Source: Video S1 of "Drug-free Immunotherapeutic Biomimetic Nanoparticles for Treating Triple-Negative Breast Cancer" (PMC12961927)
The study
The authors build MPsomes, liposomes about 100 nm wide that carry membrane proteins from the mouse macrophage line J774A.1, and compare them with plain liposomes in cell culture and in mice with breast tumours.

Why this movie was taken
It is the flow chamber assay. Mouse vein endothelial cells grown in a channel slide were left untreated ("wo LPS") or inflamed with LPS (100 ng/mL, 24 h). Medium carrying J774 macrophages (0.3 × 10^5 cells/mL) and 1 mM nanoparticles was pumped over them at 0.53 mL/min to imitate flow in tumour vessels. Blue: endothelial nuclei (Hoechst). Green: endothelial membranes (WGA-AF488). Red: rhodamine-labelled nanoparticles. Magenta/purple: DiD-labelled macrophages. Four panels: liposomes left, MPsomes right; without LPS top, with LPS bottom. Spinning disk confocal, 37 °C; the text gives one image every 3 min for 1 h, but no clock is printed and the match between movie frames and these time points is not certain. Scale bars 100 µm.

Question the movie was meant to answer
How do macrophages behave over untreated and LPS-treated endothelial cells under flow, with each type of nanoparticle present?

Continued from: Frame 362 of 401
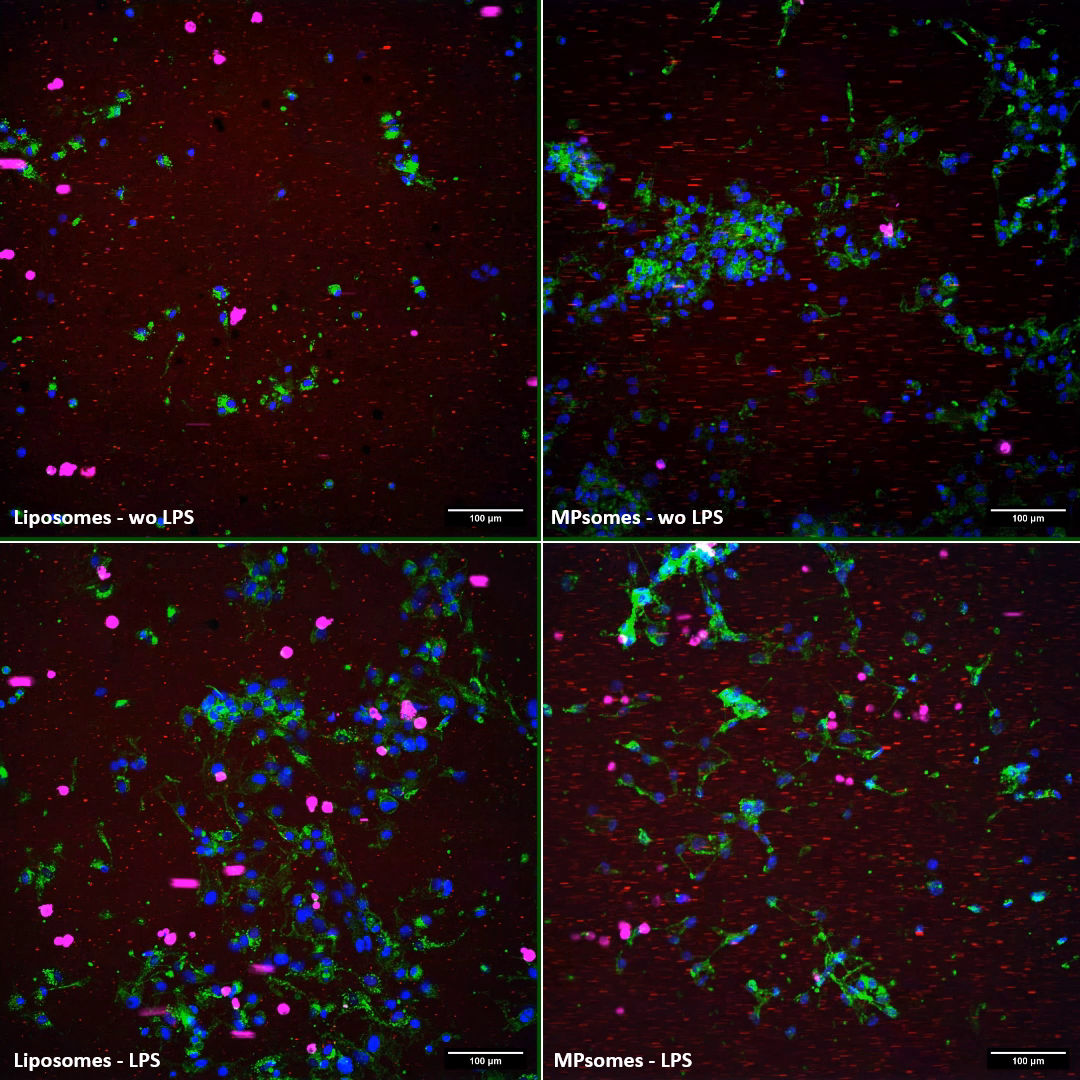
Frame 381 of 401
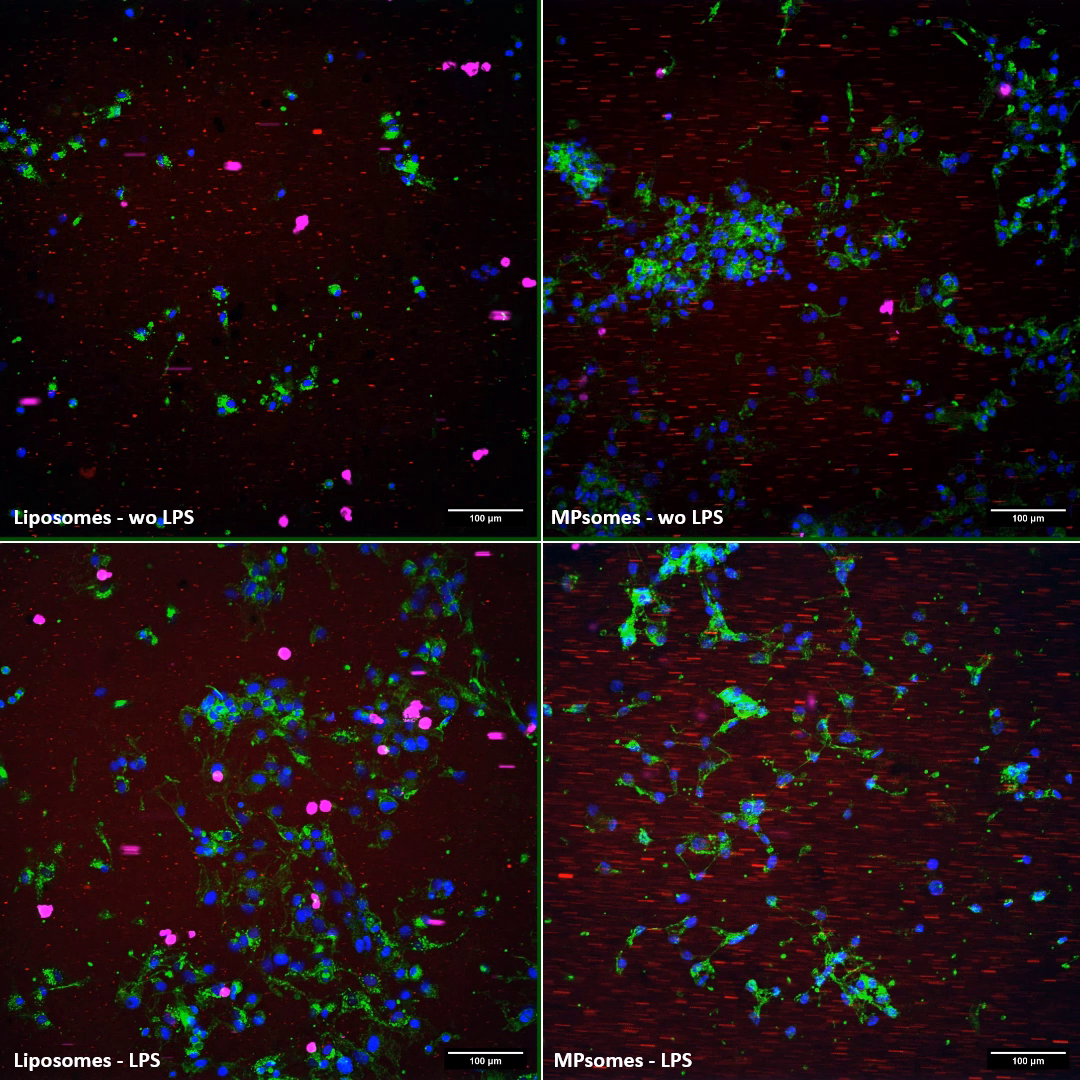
Macrophages over untreated endothelium are probably holding on, not turning over. With liposomes, about nine compact DiD-labelled cells and clumps, including a row of three, reappear rotated by 180° over unrotated endothelium, while the streaked cells are different. This looks like a separate DiD exposure displayed rotated, with attached cells retained and passing cells replaced. A rhodamine-bright patch stays where one cell of the row sat, with that cell's outline, so the macrophage is probably still there with liposomes on or inside it. With MPsomes, the pattern returns mirrored top to bottom, so those cells probably stayed too, unless an image was reused.

With liposomes and LPS, the DiD image is the frame 1 exposure again, streaked passing cells included. The apparent loss of several macrophages is therefore not an event of this interval.

With MPsomes and LPS, nearly all vanish, including both long-held pairs, leaving faint blurs. Longer particle dashes suggest a surge sheared them off, though DiD defocus or a mismatched DiD image is possible. If it was shear, even holding for many minutes on LPS-treated cells is not permanent.

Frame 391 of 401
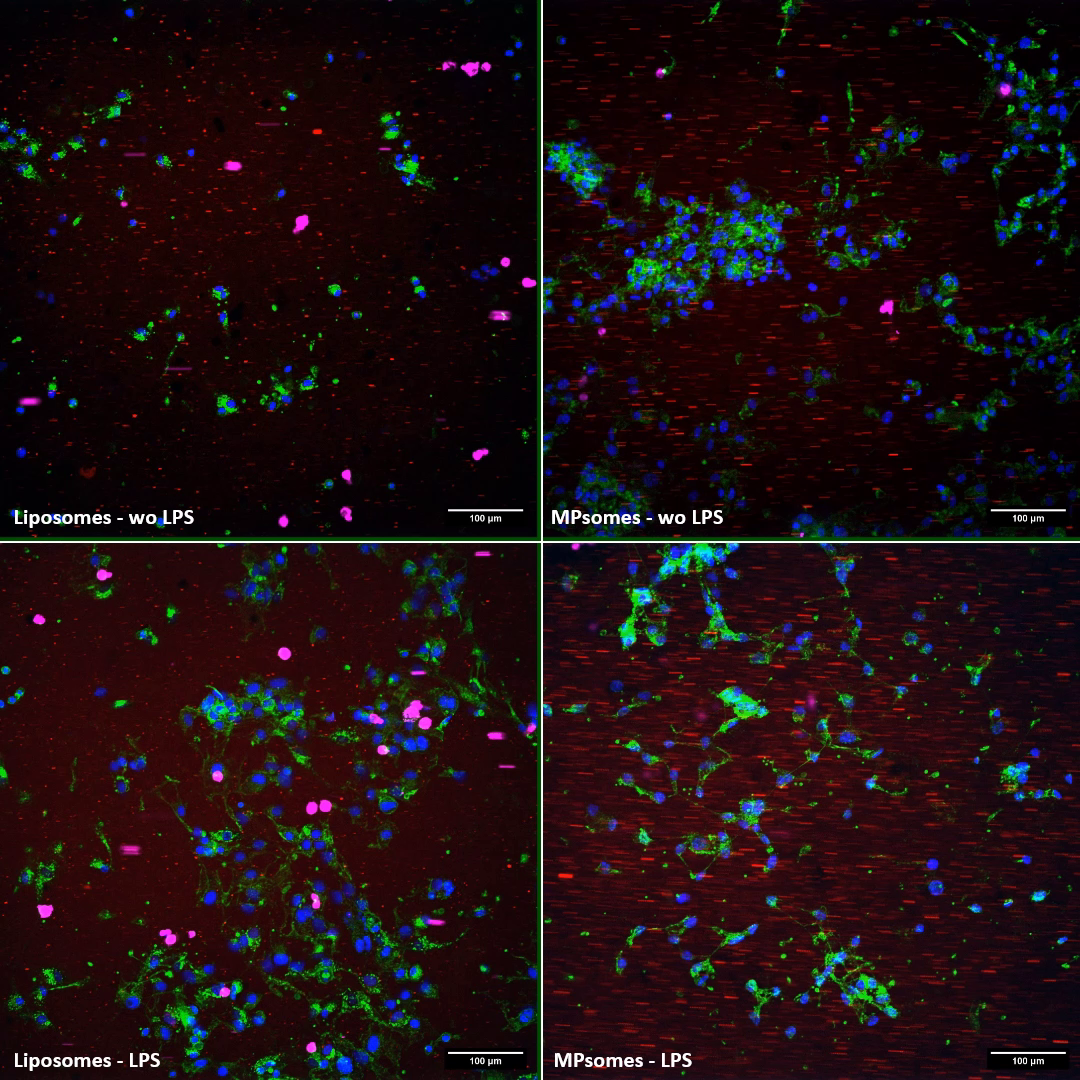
The system has not visibly advanced. Streaked macrophages and freely carried nanoparticle dashes, which flow should sweep away, lie exactly where they were in all four panels, so this is the same captured instant. The unmoved macrophages therefore add no evidence of adhesion, and the near-empty LPS channel with MPsomes adds none of lasting loss.

In that channel, the few faint DiD-labelled bodies are rounded and blurred rather than drawn into streaks, although nanoparticles around them form long dashes. They are probably macrophages moving slowly or stopped outside the focal plane, perhaps on top of endothelial cells. The endothelium itself is sharp, so defocus would have to affect the DiD channel or cells at another height, and shear remains possible for the rest. Whether LPS strengthens holding stays unresolved, given the uneven endothelium, the unreliable DiD orientation without LPS, and the repeated early exposure now shown with liposomes and LPS.

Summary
In other work, LPS makes endothelium display selectins and integrin ligands that slow and hold leukocytes. Here, DiD-labelled macrophages streamed past in streaks while others stopped on or beside endothelial islands and on bare substrate. New images come every 19 movie frames, about 3 min apart. With liposomes and LPS, macrophages fell from about 23 to ten between frames 58 and 77; nine of the twelve at frame 115 kept their sites to 229 (18 min), and all twelve at 153 kept theirs to 248 (15 min), with changing outlines, which fits firm, probably integrin-based adhesion. More than half then left by 286. With MPsomes and LPS, few stopped early and more after frame 248; all eight compact cells at 305 were still in place at 362 (9 min), while others crept along the flow axis. Many DiD images are not from the time or channel shown. With liposomes and LPS, frames 324 and 381 repeat the exposures of 58 and 1, and 343 and 362 match 39 and 20. With MPsomes alone, frame 153 shows the liposome crowd of 115 rotated, and 324 shows the LPS–liposome cells of 96. With MPsomes and LPS, frame 210 looks like frame 39.

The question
This movie answers partly. Macrophages attach on LPS-treated endothelium with either nanoparticle, and lasting attachment is shown with liposomes (frames 77–267) and with MPsomes (305–362), so MPsomes do not block capture or holding completely. Without LPS, attachment is probable: about 27 of 33 macrophages with liposomes share sites at frames 115 and 191 and are mirrored at 210, and five bodies with MPsomes recur unchanged from frame 1 to 381, rotated or mirrored in places. Those five could be one repeated exposure, so their duration cannot be judged, and the apparent surges and complete losses without LPS are not reliable events. Whether LPS strengthens adhesion or MPsomes weaken it stays unresolved: endothelial coverage and macrophage supply differ, and DiD timing is unreliable. The near-empty final MPsome–LPS panel is inconclusive.

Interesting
First, other channels mark macrophages that the DiD image omits (untreated, liposomes). A rhodamine patch at frame 172 fits inside the clump of frame 77, patches at 248 and 381 have the outline of one cell in the row seen at 229 and 362, and dim Hoechst-labelled nuclei lie under groups of frame 115. Macrophages probably held liposomes and stayed while DiD images were mismatched. I am fairly confident. Original timestamped channels and a macrophage-specific marker would test it.

Second, many macrophages settle on bare substrate, often in groups (frame 115). Integrins may bind adsorbed proteins, and attached cells may capture neighbours. The location is clear; the mechanism is a guess. Cell-free and confluent channels, with CD11b/CD18 blockade or EDTA, would separate these.

Third, with MPsomes and LPS, macrophages creep one way along the flow axis beside fixed ones (frames 248–362): of 57 linked steps, 28 stayed within 4 µm, 27 went one way and two the other, at up to about 16 µm/min. Rolling on P-selectin in a flow chamber averages about 1.6 µm/s (PMC3102115), at least six times faster, so crawling or stop-and-go creeping is likelier. Flow direction is not shown; some leukocytes crawl upstream on ICAM-1 (PMC10651737). Imaging every few seconds with known flow direction and LFA-1 or selectin blockade would test it.

